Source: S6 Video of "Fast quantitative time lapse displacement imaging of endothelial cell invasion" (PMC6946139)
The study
The authors combine light-sheet microscopy (SPIM) with image registration to measure how the matrix deforms around sprouts of human umbilical vein endothelial cells (HUVEC, LifeAct-GFP2) invading a collagen gel with red fluorescent beads and the pro-angiogenic factor S1P.

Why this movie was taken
To set two displacement measures side by side for one group of sprouts. Both panels show a 3D rendering of the segmented cell layer and sprouts (white); the beads are not drawn. Arrows are matrix displacements from bead images, coloured by magnitude (bars 0-6 left, 0-2.5 right; no unit printed, µm in the paper). Left: absolute displacement, relative to the fixed end state at about 255 min. Right: incremental displacement, relative to 5 min earlier, so none can be computed at the very start. Cytochalasin D (4 µM, disrupts actin) was added at 135 min, according to the matching figure. One frame per min, clock 00:00 to 04:14 (h:min). Volume 190 x 190 x 170 µm after drift correction; no scale bar.

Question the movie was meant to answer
How are matrix displacements distributed around the sprouts in space and time, by each measure?

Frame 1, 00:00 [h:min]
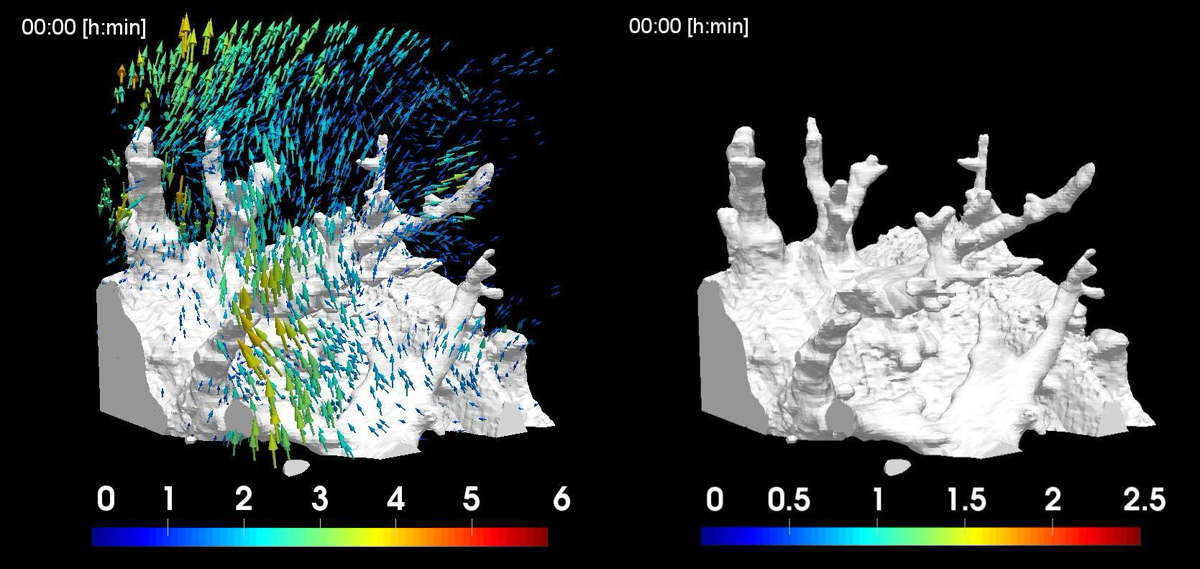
Human endothelial cells are invading a collagen gel from a cell layer, as in the early steps of angiogenesis. S1P promotes this invasion. In other work it acts through G-protein-coupled receptors and Rho-family GTPases to reorganise actin, while membrane proteases such as MT1-MMP open a path through collagen. Myosin II tensions the actin filaments and integrins pass that force to the fibres, so a sprout can pull on its surroundings as it advances. LifeAct labels the actin used to outline the cells, and beads report how the gel moves. Cytochalasin D, due at 135 min, will test how much of the deformation depends on intact actin.

Invasion is already well under way: several slender sprouts rise from the layer, some forked near their ends. The matrix already differs from its end state, by roughly 3-4 µm beside the front sprout and in the gel beyond the leftmost sprouts, but by under about 1.5 µm over much of the opposite side. Neighbouring arrows are largely aligned across many sprout widths, which suggests collagen fibres transmit a collective load. Beside the leftmost sprout, some point back toward the layer. This map cannot separate elastic pulling from lasting remodelling, and arrow direction alone does not establish push or pull. Incremental motion has no earlier reference yet.

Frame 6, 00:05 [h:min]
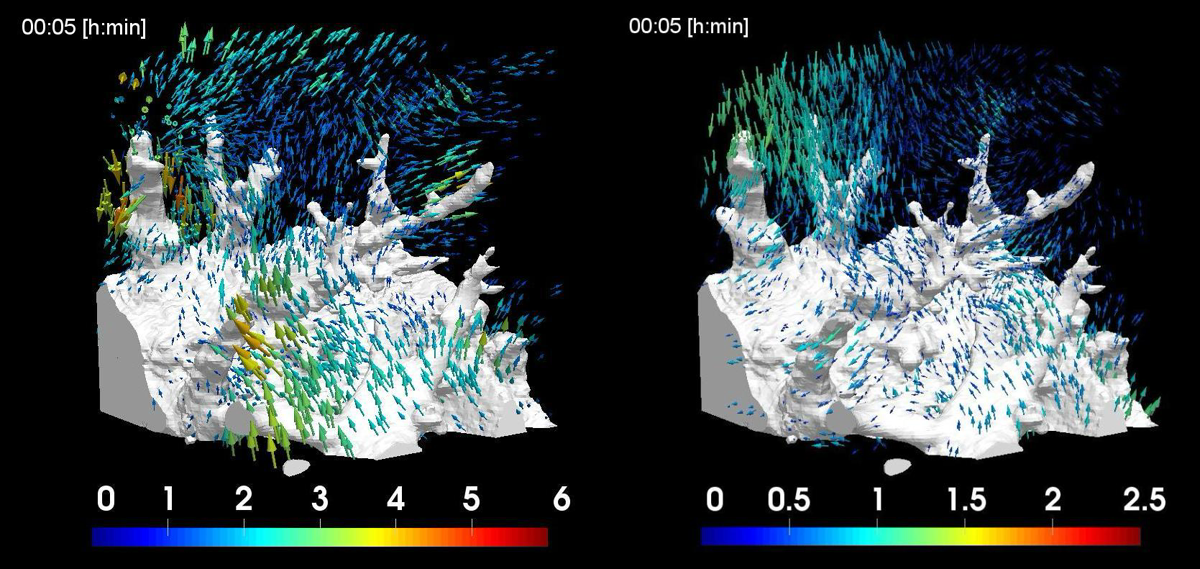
The gel above the leftmost sprouts moved about 1 µm in five minutes, mostly back toward the cell layer, while the sprouts barely changed length. The first incremental map shows this as a broad band of nearly parallel vectors, falling below about 0.5 µm in the gel beyond the central and opposite sprouts. The absolute map agrees: outward offsets in that gel shrank, whereas layer-directed ones beside the leftmost sprout grew to about 4 µm.

Inward motion fits actomyosin in the sprouts and layer tightening on adhered collagen, with fibres carrying the pull well past the tips. However, much of the change came in the first minute and then slowed, so early gel settling or residual drift could contribute.

The front sprout kept its 3-4 µm offset with mostly small increments nearby, so its surroundings hold a large displacement while moving little. Tiny side protrusions flicker near the segmentation limit and do not establish branching or retraction.

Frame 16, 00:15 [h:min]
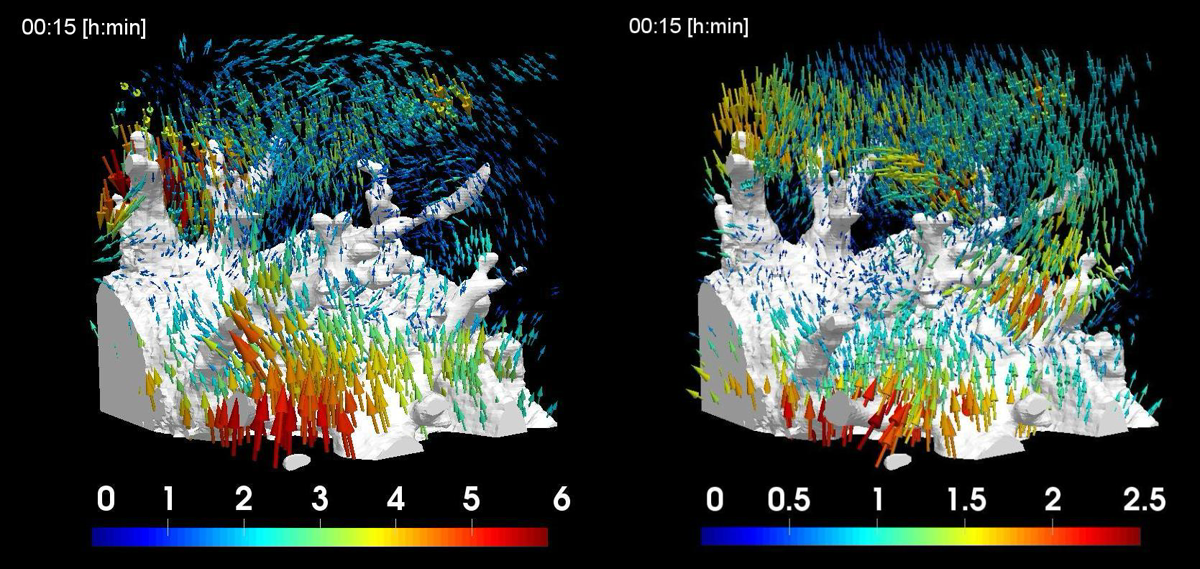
The gel around the sprouts stayed nearly still for most of this interval, then shifted abruptly within a single minute, between 00:14 and 00:15. Until then, five-minute increments were mostly below 0.5-0.8 µm, while layer-directed offsets crept up at the front edge and beside the leftmost sprout. Increments then jumped to about 2 µm or more in places: gel beyond the tips moved toward the layer, while gel at the front edge moved the opposite way, also toward the cells. Absolute offsets there now reach 5-6 µm, and the outward offset beside the long opposite sprout has largely disappeared.

Such converging motion is not a simple translation and could reflect a coordinated actomyosin contraction. However, it is volume-wide and complete within one minute, and the segmented layer and small branches changed outline around the same time. A sample disturbance or image distortion is therefore equally plausible; whether the offset persists will help.

The earlier inward motion faded once the first minutes left the five-minute window, strengthening the case for initial settling.

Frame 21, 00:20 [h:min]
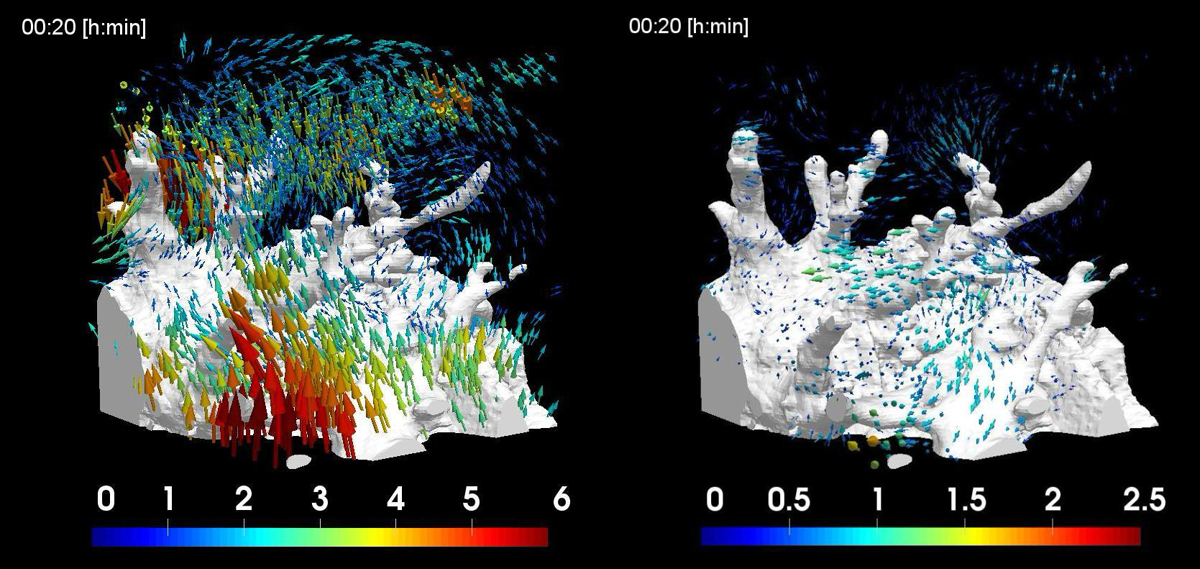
The gel has settled into its shifted state without recoiling, and it now moves little. Layer-directed offsets beside the leftmost sprout and the 5-6 µm offsets at the front edge persist, even growing slightly. The incremental map keeps showing vectors of 1-2 µm until 00:19. At 00:20, when its reference first postdates the jump, they become sparse and mostly below about 0.6 µm in the gel beyond the tips, while about 0.7-1 µm of motion remains along the cell layer. The large vectors before that are therefore mainly the earlier step still being counted, rather than continuing contraction.

This persistence argues against a one-frame image distortion. It fits sustained actomyosin tension or fibre rearrangement in the collagen, but a lasting sample shift would look the same.

The remaining motion is more local: vectors of about 0.5-0.8 µm fan around the central sprout's tip, while layer-directed offsets in the gel beyond it rise modestly. That tip-centred pattern is a better candidate for one sprout pulling its surroundings, although its amplitude is small. The sprouts show no clear elongation.

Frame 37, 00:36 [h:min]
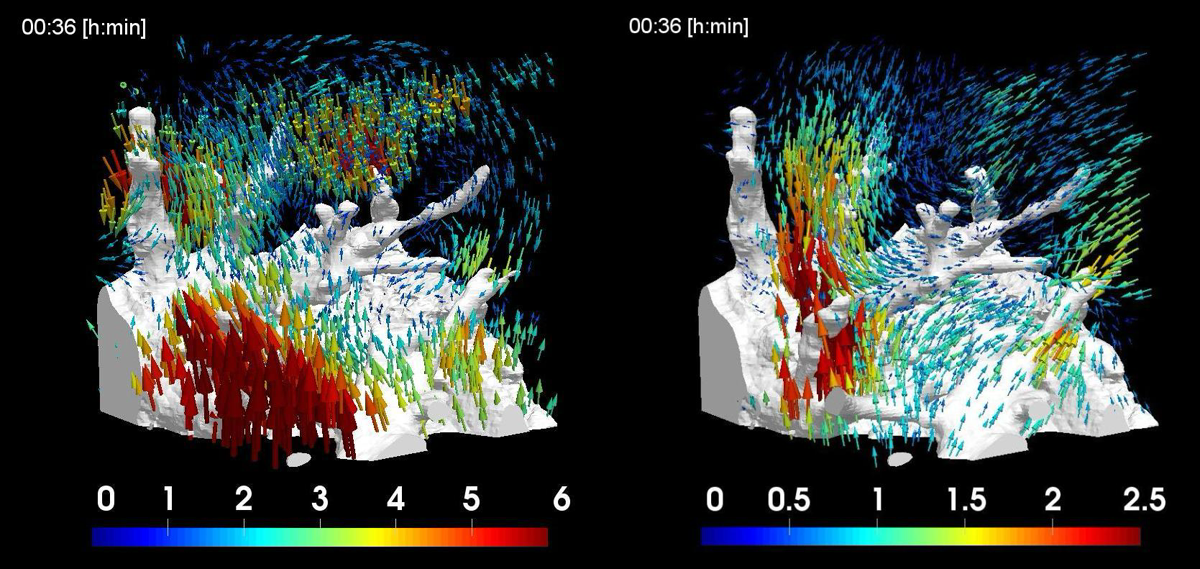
The central sprout is probably pulling on the collagen ahead of it while the leftmost sprout extends. Layer-directed offsets beyond the central tip built gradually to about 5-6 µm, with repeated local increments of roughly 0.5-1 µm there. This strengthens the earlier tip-pulling reading, since whole-sample drift would not single out one tip. The leftmost sprout became slimmer, lost a side bump and lengthened steadily through the interval. Actin-driven protrusion at its tip is the likely cause, perhaps using material from the bump.

A broad motion near the opposite side at 00:23 was gone by 00:25 and left no lasting offset, so it was probably a brief disturbance or registration error.

From about 00:35, a second abrupt movement exceeded 2 µm around the front sprout. Front-edge offsets rose to 6 µm or more, while layer-directed offsets beside the leftmost sprout eased. Contraction at the front with release beside the left sprouts could explain this, but so could a sample shift. The neighbouring forked sprout is now obscured or unsegmented, so its retraction cannot be inferred.

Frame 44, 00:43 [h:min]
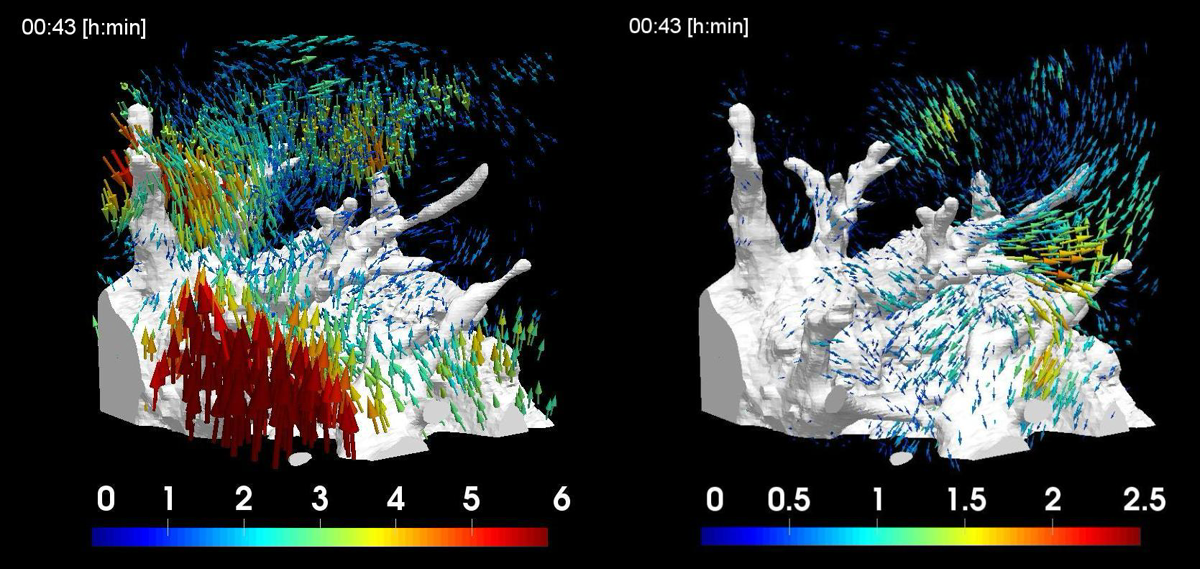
The forked sprout is intact, and the burst of gel motion around it has ended: increments above 2 µm fell mostly below 0.5 µm by 00:43, uncovering its branches. It had been hidden by arrows rather than retracted. Layer-directed offsets near its tips rose to about 4-5 µm, while front-edge offsets stayed at or above 6 µm. This retained, converging displacement fits contraction more than the release I suggested earlier at the left sprouts, although a disturbance remains possible.

The gel ahead of the central sprout partly recoiled from about 5-6 to 4 µm, with local increments reaching 1-1.5 µm as the tip narrowed. Loss of actomyosin pulling or adhesion there is probable, suggesting that some of this deformation was elastic.

A slender opposite-side sprout appeared longer within a minute around 00:38, then thickened. Sudden detection of an already present thin process is likelier than such rapid growth. Nearby offsets then fell, with increments of about 1.5-2 µm, suggesting local redistribution of traction.

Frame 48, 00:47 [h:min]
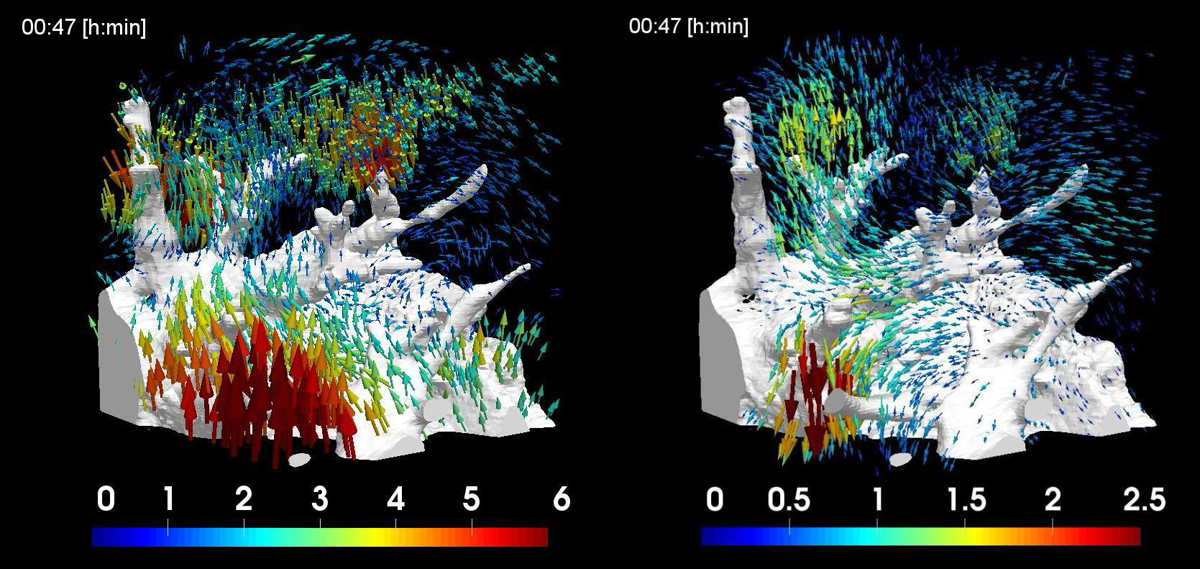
The contractile load shared by the front and forked sprouts is probably being partly released, well before cytochalasin D is added. By 00:45 the gel was quiet, with increments mostly below 0.5 µm beyond the tips and somewhat higher along the layer. From 00:46, gel at the front edge moved away from the cells, exceeding 2 µm by 00:47, while gel around the forked tips moved outward by about 1-1.5 µm. Absolute offsets fell to match, to about 3 µm near the forked tips and 4-5 µm on the leftmost side of the front edge; its centre still holds about 6 µm.

This roughly mirrors the converging motion around 00:36, so at least part of that deformation was probably recoverable. Myosin relaxation or adhesion loss could cause the release. Opposed directions argue against simple drift, though a disturbance remains possible.

Meanwhile, layer-directed offsets beyond the central tip climbed back to about 5-6 µm, with increments near 1-1.5 µm. Its earlier recoil was therefore temporary, and renewed pulling is likely. A small gap appears in the layer beside the leftmost sprout's base from about 00:45; cells separating there or a thin spot lost from the segmentation could produce it. The forked sprout is again partly covered by arrows, so no retraction can be inferred.

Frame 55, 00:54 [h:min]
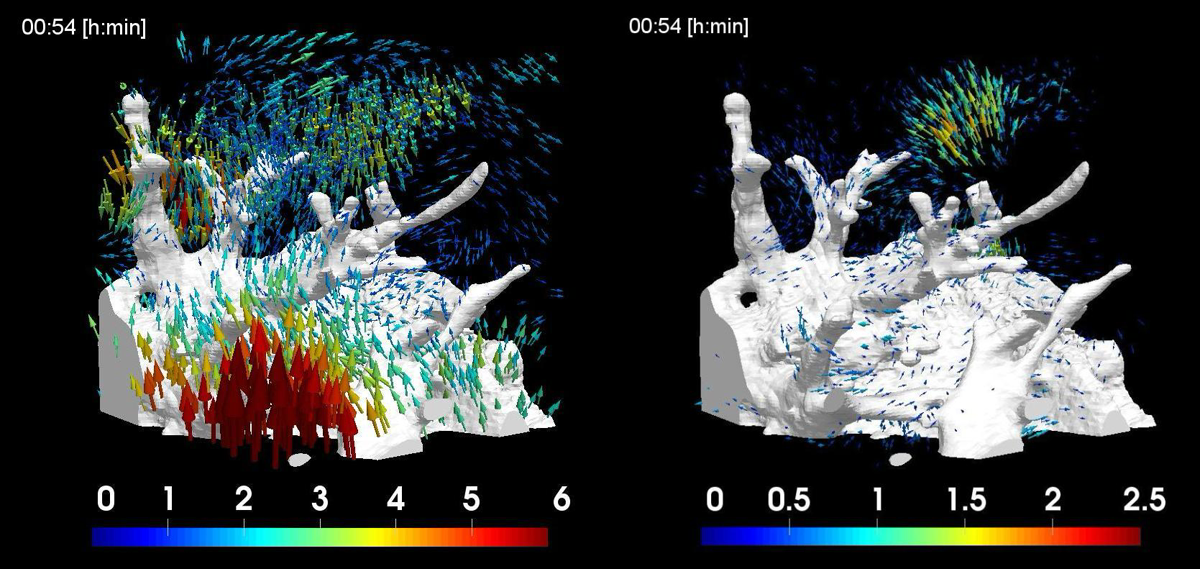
The central sprout probably loses its grip on the collagen ahead of it. Its renewed pull lasted only until about 00:48. The gel there then began to ease back and, between about 00:50 and 00:52, sprang away from the layer, with increments reaching about 2 µm. Absolute offsets fell from 5-6 to roughly 2-4 µm. Over the same minutes the pointed tip became shorter and blunter, which fits adhesion failure and withdrawal of a thin protrusion, although the segmentation may simply have lost a faint tip. Repeated loading and recoil here suggests cycles of attachment, pulling and slip in a largely elastic gel.

The release around the front and forked sprouts completed first. Most of it was over by about 00:48; the vectors above 2 µm at 00:50 mainly still count that step. Offsets near the forked tips stay reduced, the uncovered forked sprout is intact, and the centre of the front edge still holds about 6 µm. Such staggered, local releases favour separately regulated traction over whole-sample drift.

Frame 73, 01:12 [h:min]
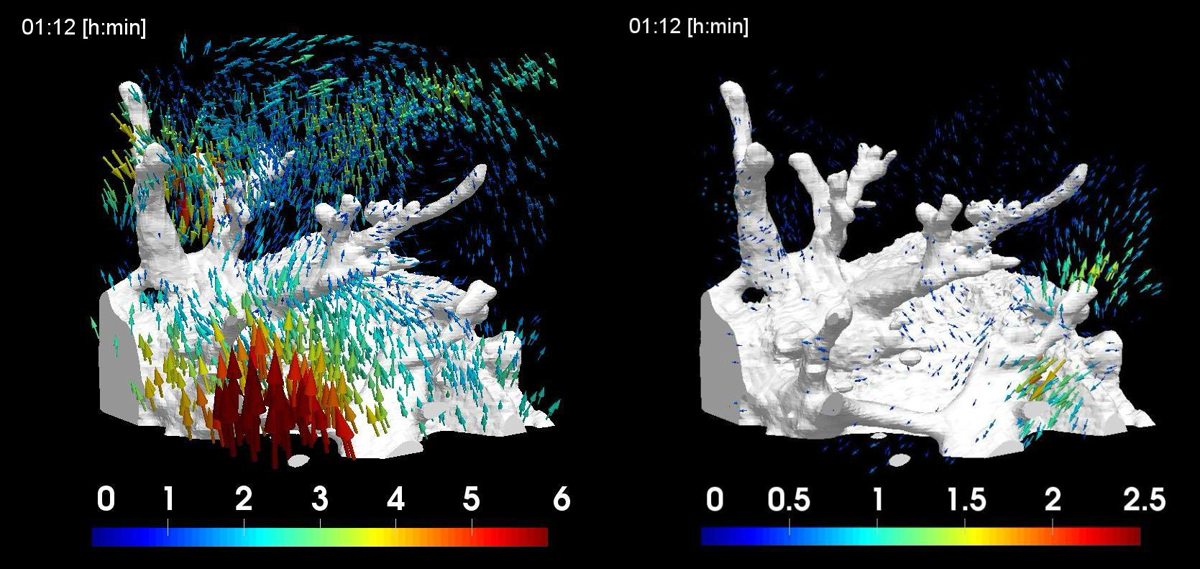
The slender opposite-side sprout is retracting, and the gel it held is probably being released. It shortened steadily from about 00:54, passed through a briefly forked tip near 01:00, and is now a blunt stub. Around 01:06-01:09, gel beside it moved toward the shrinking tip by about 1 µm or more; by 01:12 nearby vectors fan away from it at up to about 1.5-2 µm, and local absolute offsets are falling. Actomyosin shortening while still attached, followed by adhesion failure, would produce this pull-then-recoil order.

Recoil ahead of the central sprout had faded by about 01:00. One of its neighbouring short branches then sank into low bumps, while gel motion reached about 1.5-1.8 µm around 01:03 between the central and opposite sprouts, suggesting load redistribution between them.

The leftmost sprout instead lengthened modestly, with little gel motion nearby, so protrusion need not bring strong new traction. The forked sprout's thin tip became a cluster of short lobes. The front-edge centre still holds about 6 µm, though its flanks relaxed somewhat.

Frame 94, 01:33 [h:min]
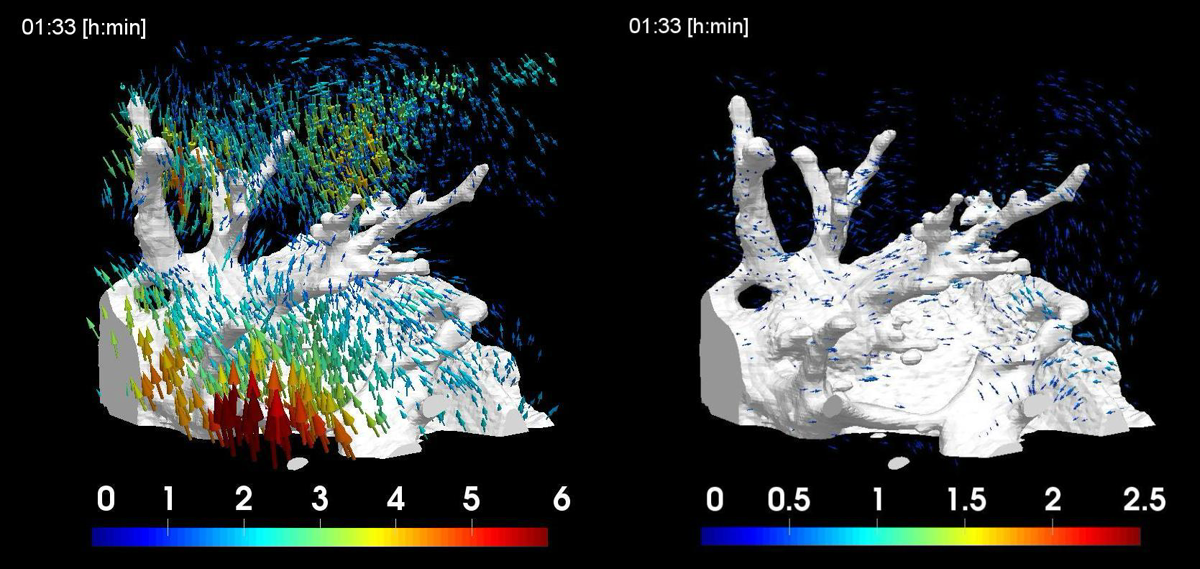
The endothelial cells now load the collagen slowly near the central sprout while easing it at the front. The retracting opposite-side sprout's release faded by about 01:19, and that sprout became part of a broader, arched protrusion. From about 01:19 to 01:26, increments of roughly 0.5-1 µm gathered around the central tip, and layer-directed offsets beyond it climbed from about 2-3 to 4 µm, holding through 01:33. This gradual reloading after the earlier abrupt recoil supports the attach-pull-slip reading: integrin adhesions probably re-form and myosin rebuilds tension. The central tip meanwhile slims from two lobes towards one, so pulling does not require it to advance.

The forked sprout's lobes resolved into one slender branch by about 01:19, which then lengthened, consistent with actin protrusion concentrating at one front. The leftmost tip shortened modestly after about 01:27 without strong recoil, perhaps because it bore little load. The front-edge centre remains near 6 µm, but the zone above about 5 µm around it shrinks to roughly half between 01:12 and 01:33. This slow easing without an abrupt recoil suggests gradual loss of traction or fibre relaxation there. Only the outermost left flank gains slightly, to about 4 µm.

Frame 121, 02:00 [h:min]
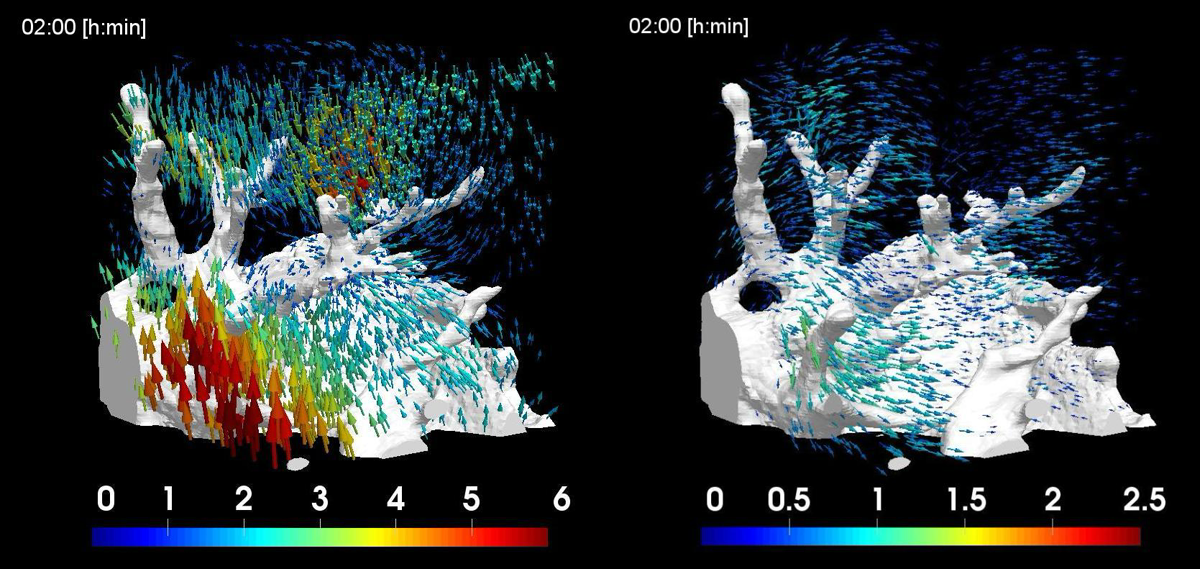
The front sprout has loaded the collagen around it more strongly and is now partly easing off, still before cytochalasin D. After a small local pull near 01:38, increments of about 1.5-2 µm gathered beside it around 01:51, and the zone of 6 µm offset spread from the front-edge centre to its left flank. Meanwhile its lumpy outline resolved into an upright column with a rounded tip. Contraction and protrusion are probably coupled here, with adhesions supporting both. By 02:00 that flank has eased slightly.

Beyond the central tip, layer-directed offsets climbed slowly from about 4 to 5-6 µm, although the tip became blunt and two-lobed by 01:56. This supports slow reloading, and shows that blunting need not mean lost grip. The leftmost sprout slimmed and lengthened modestly.

The 02:00 motion is different: largely sideways vectors of about 0.5-1 µm span most of the volume, suggesting a sample shift or residual drift added to local relaxation. A thick opposite-side ridge also appears within four minutes, more likely a segmentation change than growth.

